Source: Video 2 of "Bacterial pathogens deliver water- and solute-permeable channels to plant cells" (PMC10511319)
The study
The authors investigate the biochemical function of AvrE-family effectors, large proteins that plant-pathogenic bacteria deliver into host cells. They express two of them, DspE (from Erwinia amylovora) and AvrE (from Pseudomonas syringae), in Xenopus laevis oocytes and test whether the oocytes' handling of ions, water and dyes changes.

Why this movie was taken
It is the low-osmolarity test for DspE; a companion movie tests AvrE. Left panel: five control oocytes (per the methods, controls are injected with water). Right panel: five oocytes injected with 2 ng dspE cRNA each. After 24 h for protein expression, oocytes were moved from 200 mOsm saline to 40 mOsm saline (diluted fivefold with water) and imaged immediately. These are stereomicroscope images (×7.5) with no fluorescent marker; colours do not report a molecule. One picture was taken every 20 s and played at 3.33 Hz; many file frames are repeats. No clock or scale bar is visible.

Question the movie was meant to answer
Do the size, shape or integrity of oocytes change over time in diluted saline, and do DspE-injected oocytes differ from controls?

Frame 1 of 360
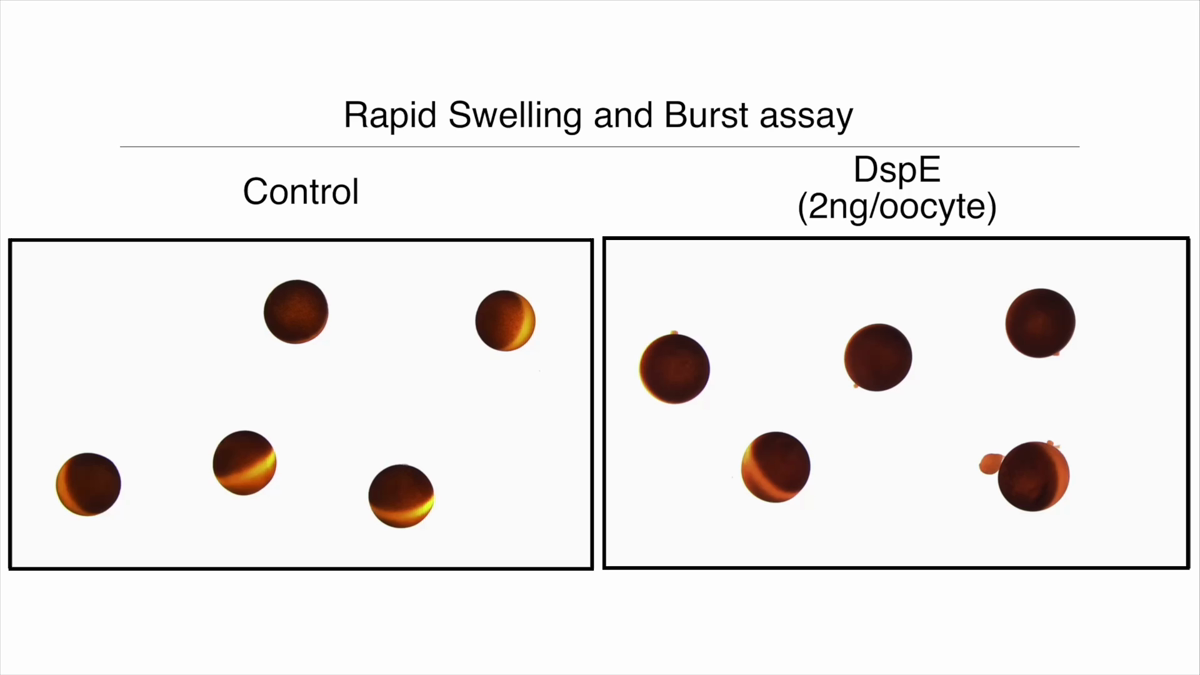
Each sphere is a single Xenopus oocyte, a millimetre-scale egg precursor packed with yolk. Melanin granules darken its animal half, while the vegetal half is pale. A folded plasma membrane lies beneath a tough vitelline envelope. From other work, this membrane has few water channels, so an oocyte swells only slowly in dilute medium, which makes it a good host for testing foreign permeability proteins. Here the saline has dropped from 200 to 40 mOsm, so water is drawn into every cell. If DspE lets water through the membrane, or alters ion balance so that more water follows, its oocytes should swell faster and perhaps rupture.

The five controls are smooth, intact spheres, and those seen from the side show a sharp boundary between animal and vegetal halves. The DspE oocytes are still rounded but already about 9% wider on average, roughly 30% more volume, and even the smallest is wider than the largest control. Three carry a tiny tip at one point. A fourth has a pale lobe at its side and small tufts at its edge, probably yolky cytoplasm escaping through weak points, one perhaps the injection site. The groups therefore already differ at the start. That could reflect rapid swelling before the first picture, solute and water uptake or damage during 24 h of expression, or natural size variation; one frame cannot separate these, nor show whether DspE itself conducts water.

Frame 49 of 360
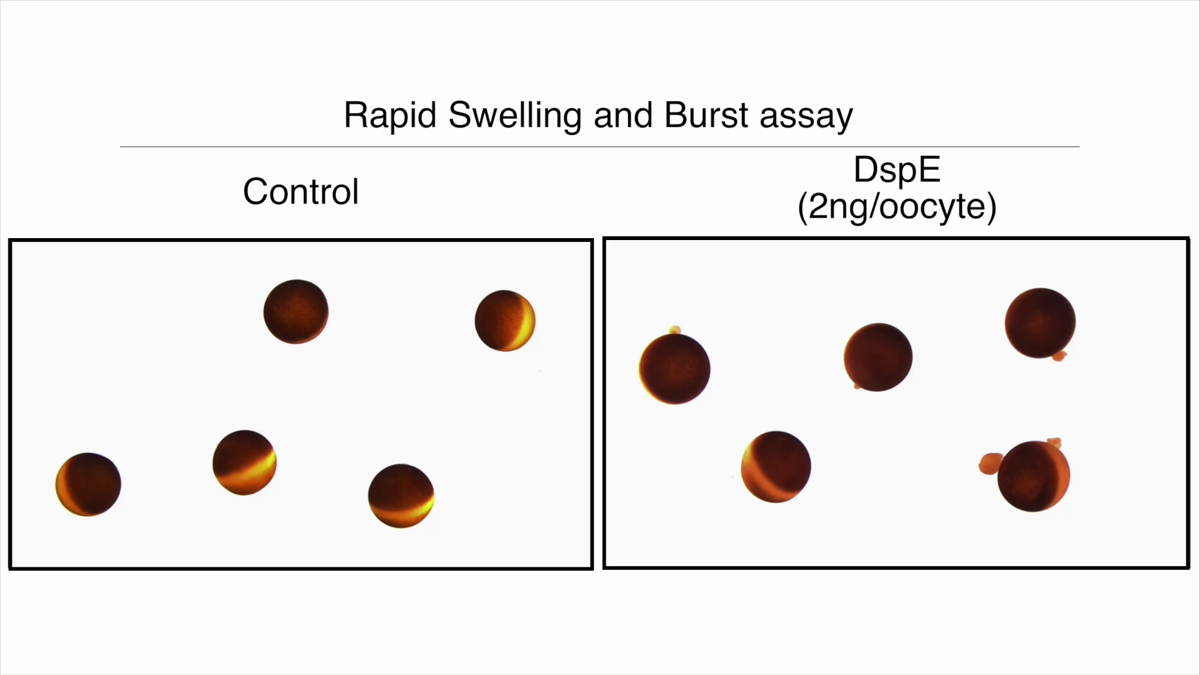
Every oocyte is now taking up water, and the DspE cells are taking it up faster. Over about two minutes all five DspE bodies widen by 1.2–1.3% while the controls widen by 0.7–0.9%, which is roughly 4% against 2% in volume if they swell as spheres. The DspE cells gain this while already leaking, so their true inflow may be higher still.

The DspE oocytes are also pushing out their contents, probably under rising internal pressure. Buds grow at fixed points on three of the five: the small tips on two cells enlarge into distinct knobs, and the tufts on the already leaking cell merge into a second lobe, while its side lobe enlarges only slightly. The other two extrude almost nothing yet although they swell just as fast, so what differs between cells is probably where and when the surface gives way rather than how fast water enters.

The controls keep a smooth outline. Because they were also injected, a puncture alone does not explain the leakage, and the cell with two outlets suggests more than one weak site.

Continued extrusion with continued swelling makes old, static damage unlikely as the full explanation. It fits faster water entry with DspE, but a membrane or cortex weakened during expression could add to it.

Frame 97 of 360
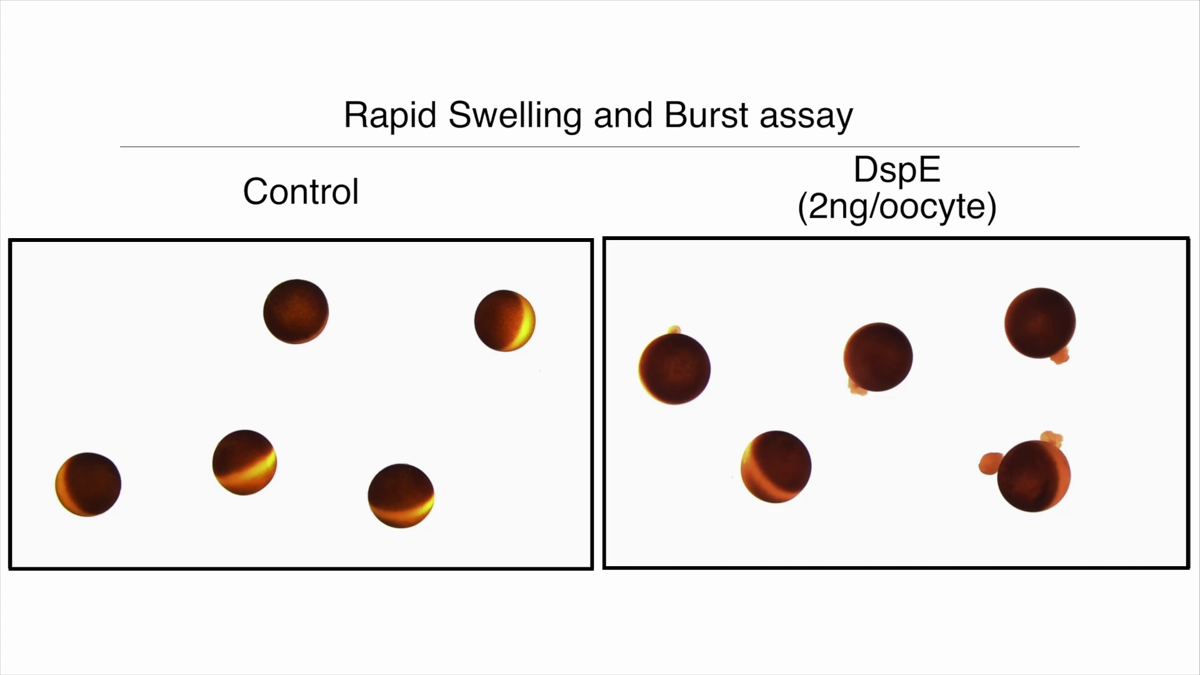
Water is still entering the DspE oocytes faster than contents leave, because they expel yolky cytoplasm yet go on widening, most by 0.8–1.2% in this interval against 0.7–0.9% in the controls. Their early lead over the controls is already shrinking, as expected if leakage relieves pressure and dilution weakens the osmotic drive. The neighbour with a knob now widens by only 0.4%, so its steadily growing, lobed outflow is taking up much of its gain.

A fourth cell, the central one, now joins in: its tiny tip barely changes at first, then quickly spreads into a ragged clump. That delay followed by a rush fits a small breach that resists until its edges give way, after which thick, yolk-rich cytoplasm can pass more easily. Its body does not narrow, so the loss is small beside the inflow.

In the cell with two outlets, the newer one grows while the older lobe stays almost static. Yolk may have plugged the old opening, or the oocyte's wound repair may have sealed it, leaving the newer one as the easier route. The bud on another cell has also stalled, and the fifth remains smooth.

All five controls stay intact as they slowly swell, so this osmotic drop alone is not breaching oocytes on this timescale.

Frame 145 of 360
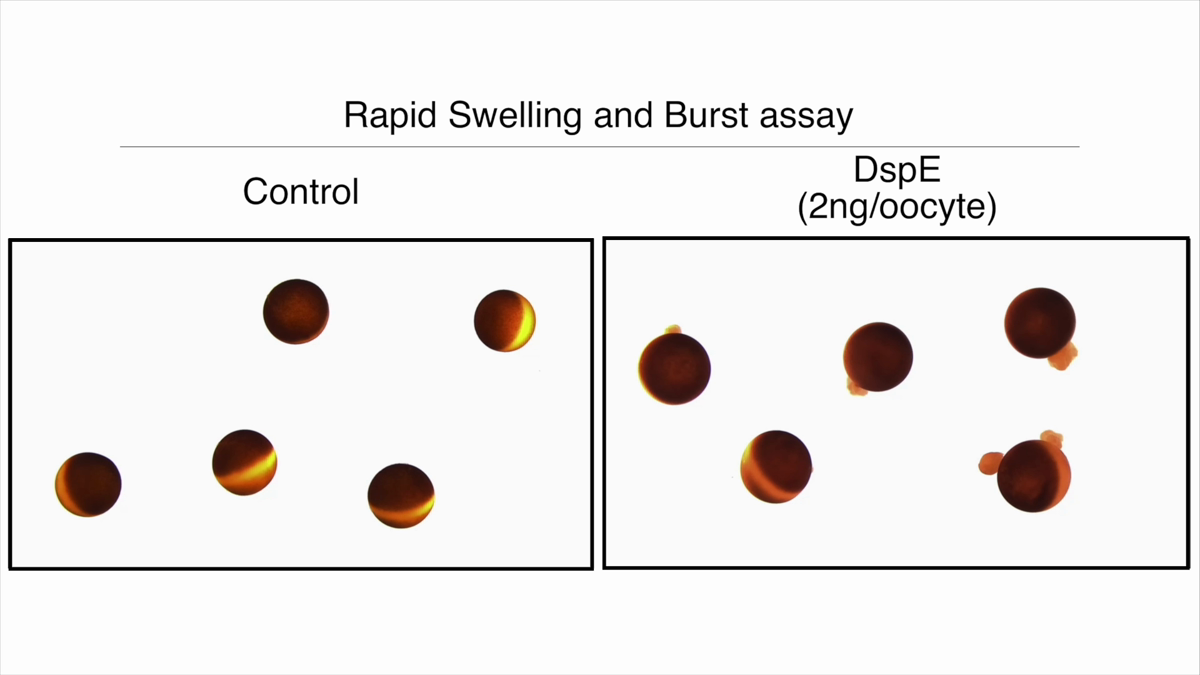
Outflow from the DspE oocytes has become very uneven, and body width now shows which cells are open. The cell that was extruding steadily nearly triples the visible area of its lobed mass, and its body has stopped widening, so outflow there roughly matches inflow. In the others the breaches have nearly stopped: the central cell adds little after its rush, one bud stays stalled, and both lobes of the two-outlet cell are almost static. These bodies go on widening by about 0.6–0.8%, close to the controls at 0.6–0.8%.

Water is therefore still entering the stalled cells, and closure, not loss of osmotic drive, probably explains why they stopped leaking. Yolk plugs or wound repair may hold the openings shut; in Xenopus oocytes, injury-triggered calcium influx builds an actin and myosin ring that closes large wounds (PMC8509258). Clear fluid could still escape unseen.

The fifth DspE oocyte, smooth until now, has widened about 3% since the start and shows a tiny tip on its pigmented edge at the end, possibly the start of its own breach. The controls remain intact as they slowly swell.

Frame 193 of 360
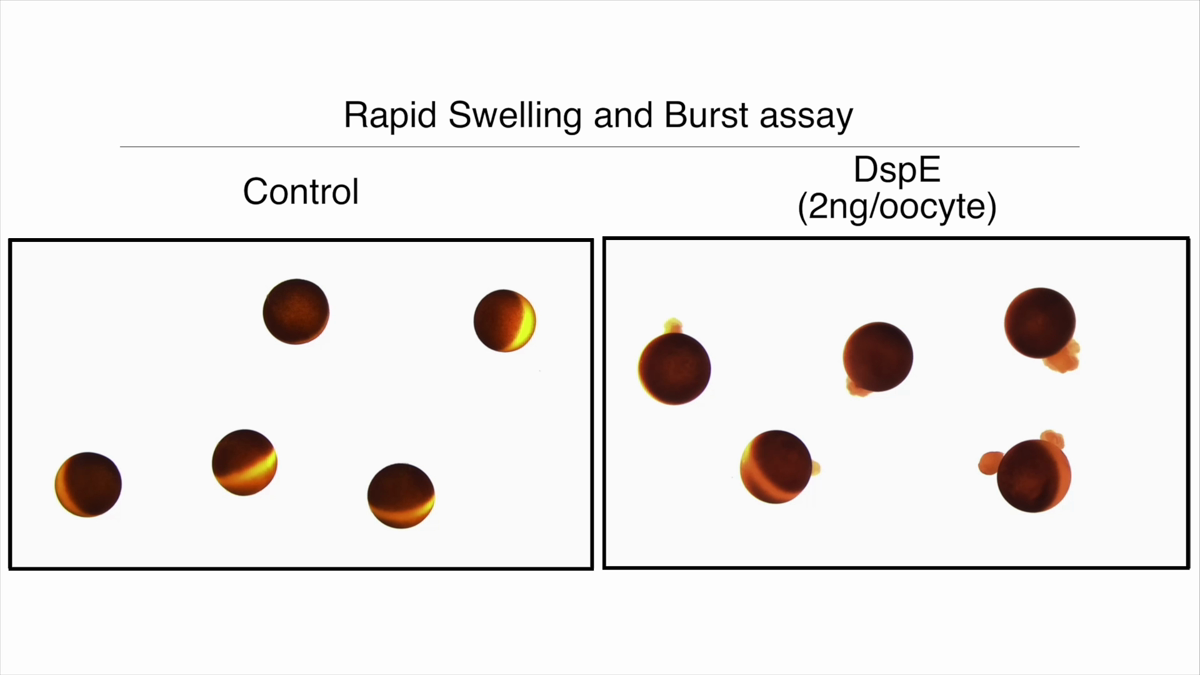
All five DspE oocytes have now breached. The fifth cell's tiny tip was a real opening: it grows steadily into a small rounded bud while the body keeps widening by about 0.7%, as fast as the controls. Inflow therefore still exceeds what this small hole lets out. The bud is pale although it emerges from the pigmented side. Since melanin sits mainly in the cortex, this is probably deeper yolky cytoplasm passing through a local hole rather than pigmented surface bulging outward.

The stalled bud on another cell also starts growing again, adding a paler, taller cap. Its body had gone on swelling during the stall, so a yolk plug or partial repair probably held until pressure pushed past it. The steady leaker keeps adding paler lobes, perhaps thinner or more diluted cytoplasm, and its body still does not widen. The central clump gains little and the two-outlet cell is nearly static.

The controls remain intact and go on swelling slowly. The late fifth breach suggests that DspE oocytes share a vulnerability but differ in timing. By now this cell takes up water no faster than a control of smaller size, so the breach may owe as much to its greater starting size or a weaker surface as to its current rate of water entry.

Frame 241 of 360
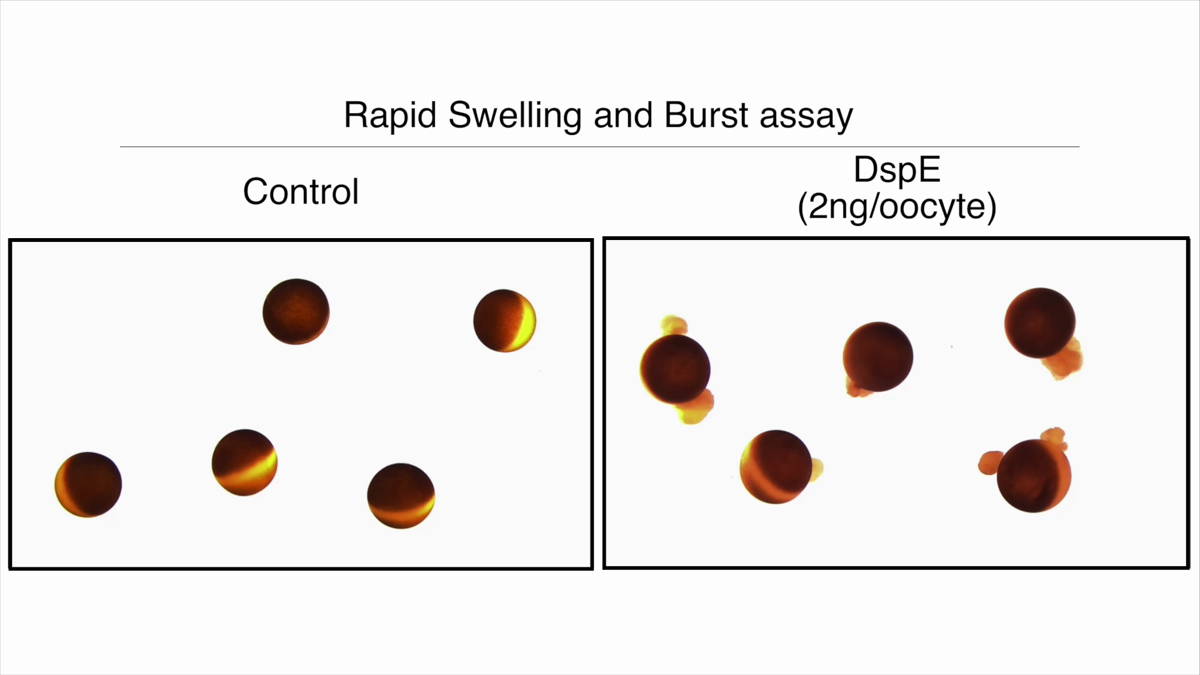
The DspE oocyte whose bud had restarted now ruptures at a second site, almost opposite the first. A small tip appears there first, then within about 20 s a large, pale lobe of yolky cytoplasm bursts out and soon outgrows the old bud. The cell body narrows by about 3% in diameter, roughly a tenth of its volume, and returns close to its width in the first picture, while its neighbour keeps widening. The envelope was therefore probably stretched by the swelling and recoiled when contents escaped faster than water entered, although wound-triggered actomyosin contraction could also contribute. The first bud still widens after this second breach, so the pressure was not fully spent.

Two distant openings make a single injection puncture an unlikely explanation, in this cell as in the earlier two-outlet one. That cell also resumes slight outflow: its newer lobe gains a paler tip, so its stall was temporary too. The last cell to breach keeps enlarging its bud slowly, while the central clump barely changes.

The controls stay intact and keep swelling slowly. The recoil favours real pressure build-up over passive leakage, but a cortex weakened by DspE could still set where cells fail.

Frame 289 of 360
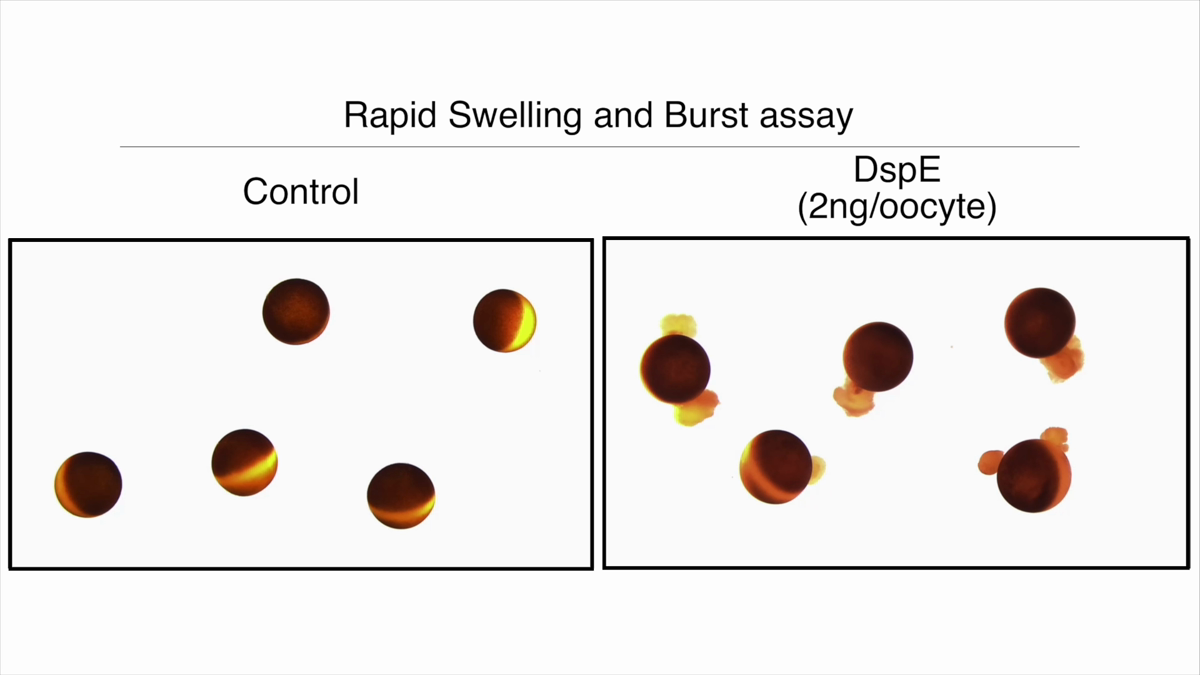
The central DspE oocyte starts discharging again after its long stall, so its opening was held shut rather than the cell having run out of pressure. Its old clump first lengthens slightly, then a paler mass of yolky cytoplasm surges through a narrow neck and fans out, roughly quadrupling the visible area of escaped material before outflow slows. A yolk plug or partial wound repair probably gave way as water kept entering: the body had widened steadily through the stall and stops widening once the outlet reopens. It does not narrow, so inflow roughly balances this loss.

In the cell that ruptured twice, the older bud spreads into a wide, pale cap, growing by about half, and the newer lobe gains about a quarter, so a second breach did not permanently divert outflow from the first. Its narrowed body does not re-expand, so two open outlets seem to carry off whatever enters. The last cell to breach enlarges its bud by nearly half and still widens slightly. The steady leaker and the two-outlet cell add a little.

The controls remain intact although their slow swelling continues, so repeated discharge is still confined to DspE oocytes, but this does not identify the route of water entry.

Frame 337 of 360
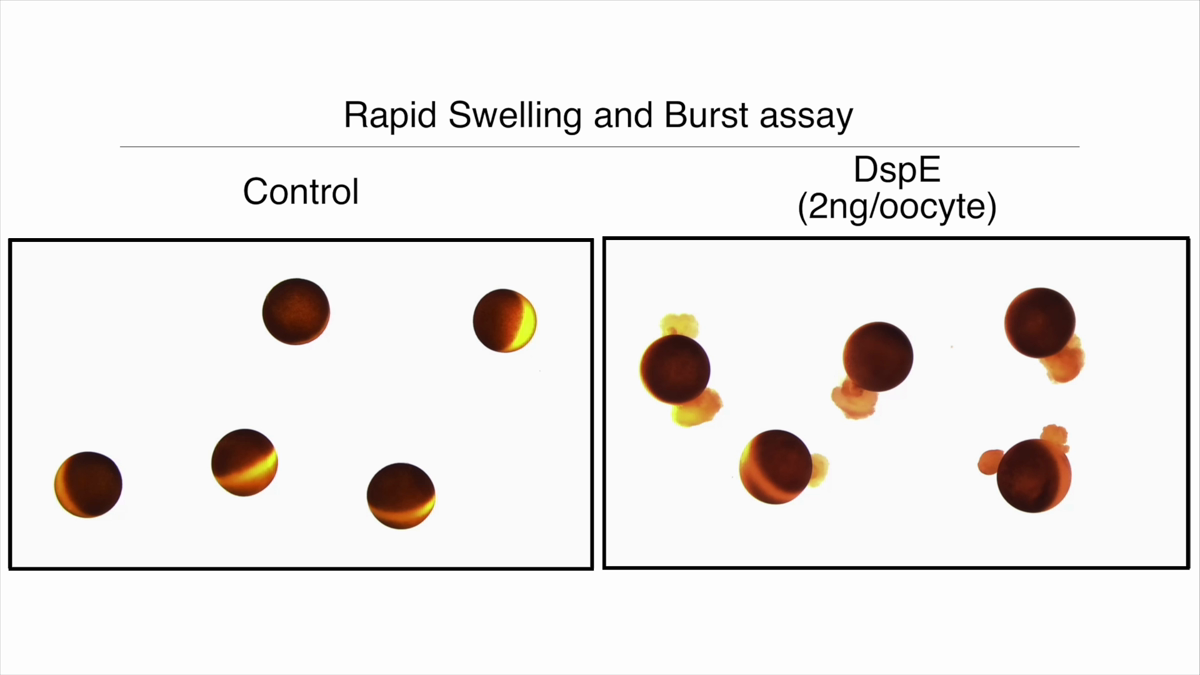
Discharge from the DspE oocytes has slowed but has not stopped in any of them. In the central oocyte, a darker, denser core of cytoplasm sits at the neck and, late in the interval, swells and pushes into the paler fan without enlarging it much. Pressure there is probably still enough to move material, but the thick cytoplasm may be slowing the outlet. The last cell to breach continues its steady growth, its bud becoming taller and wider, by about half in visible area.

The twice-ruptured cell still feeds its second lobe, by about a fifth, and a small dense plug appears at the base of its old cap. The steady leaker and the two-outlet cell add only 10–15%. The last cell to breach and the two-outlet cell still widen slightly, whereas the central, steady-leaking and twice-ruptured bodies hold their width. In those three, inflow and loss are nearly balanced.

The controls remain intact while still widening, by about 0.5% here, which is now more than any DspE body. An intact surface keeps the water it takes in; a breached one passes the gain out. The contrast supports a DspE-dependent loss of osmotic tolerance, while leaving open whether DspE passes water, shifts ions or weakens the cell surface.

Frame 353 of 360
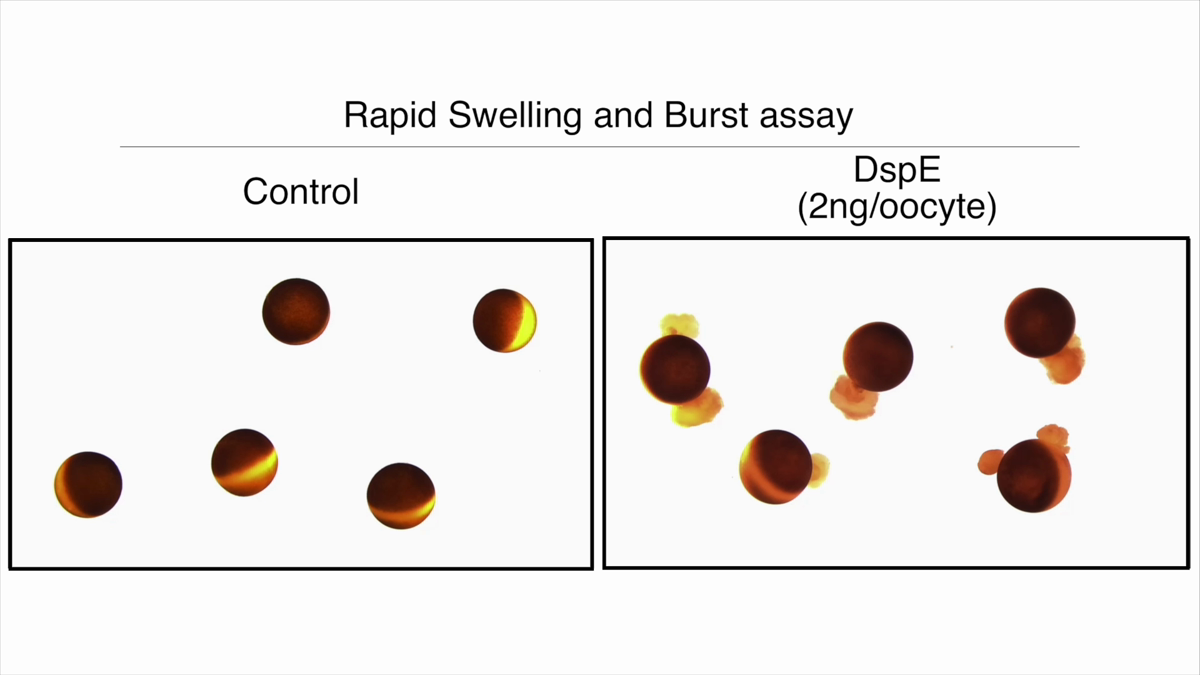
The central DspE oocyte is still driving cytoplasm out through its neck, so the dense material there was not a lasting clog. That darker mass moves outward and widens into the base of the paler fan, filling in the side next to the cell, while the fan's outer edge advances only slightly. Fresh, less dispersed yolky cytoplasm is probably pushing in behind older material that has already loosened in the dilute saline. The body keeps its width, so inflow roughly replaces the loss.

The other four DspE oocytes add only a little in these last 40 s, but none has stopped. The bud on the last to breach and the newer lobe of the two-outlet cell each gain about a tenth in area. The controls remain intact and are still widening slightly, which shows that the osmotic gradient has not run down by the end.

As the movie nears its end, all five DspE oocytes have burst locally and no control has, although the controls have gained about 5% in diameter, roughly 15% in volume. DspE therefore makes oocytes intolerant of dilute saline. Faster water entry is a probable part of this, but morphology alone cannot show whether DspE itself forms the water path.

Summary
A *Xenopus* oocyte in dilute saline gains water, but its poorly permeable membrane normally keeps swelling slow. DspE oocytes lose this tolerance. New pictures appear every eight frames, so at 20 s per picture each frame is 2.5 s and the movie lasts nearly 15 min.

At frame 1, DspE oocytes are about 9% wider than controls, three carry a tiny tip and one has a lobe outside it. By frame 49 (2 min), three extrude yolky cytoplasm, and by frame 97 (4 min) the central cell joins. The fifth shows a tip at frame 145 (6 min) and a clear bud by frame 193 (8 min). Between frames 193 and 241 (8–10 min), one cell ruptures at a second site and narrows by about 3%. The central cell discharges again by frame 289 (12 min), and outflow is slow but continuing at frame 353 (14.7 min).

Bodies stay round throughout, so the bursts are local. Controls stay intact while widening steadily by about 5%, roughly 15% in volume.

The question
The movie answers the descriptive question clearly for integrity and partly for size. All five DspE oocytes breach and extrude contents, while no control does (compare frames 1, 193 and 353). Shape changes through buds and lobes, not loss of the round body.

Both groups swell. In the first 2 min all five DspE bodies widen by 1.2–1.3% and controls by 0.7–0.9%. The lead then fades, and the fifth DspE cell gains about 5% overall, like a control. In the companion movie, with a tenfold higher cRNA dose, four AvrE oocytes widen by about 2% in the first 2 min against 0.3% in their controls, so the early contrast is weaker here.

The larger difference is the one present at the start. No DspE cell is as small as a control, and AvrE oocytes in the companion movie also start about 9% wider, which makes chance size variation less likely. At the early DspE rate, a 9% gain would take about 14 min, so much of it probably arose before imaging, during expression or in a brief fast phase. No picture precedes dilution to decide.

The movie supports DspE-dependent osmotic intolerance, with some evidence of faster early water entry. It does not show whether DspE forms a water path, shifts ions or weakens the cortex. Five cells per group is a small sample.

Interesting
1. Outflow stops and restarts (central cell, frames 97–289). Stalled bodies keep widening, whereas the steadily leaking cell stays level and the central body stops widening when its outlet reopens. Water therefore keeps entering while the breach is shut. I am fairly sure of this; whether yolk plugs or wound repair closes it is a guess. Imaging cortical actin and a leaking dye, with and without calcium, whose influx drives oocyte wound repair (PMC8509258), could separate them.

2. Two cells have two separate outlets, and one narrows by about 3%, close to its starting width, as its second opens (frames 225–246). This suggests a stretched envelope that recoils, with weak points beyond the injection site. The narrowing is clear, since every other body changes smoothly; its cause is less sure. Marking injection sites, measuring pressure and inhibiting myosin would test it.

3. DspE cells breach at different times despite equal cRNA doses and almost equal early swelling rates. Local surface strength or starting size may set onset more than water entry does. The spread is clear in this sample, but its cause is unknown. Tagged, still-active DspE could relate expression to burst time. Imaging from before dilution, with an isosmotic control, would also separate fast swelling from earlier damage.

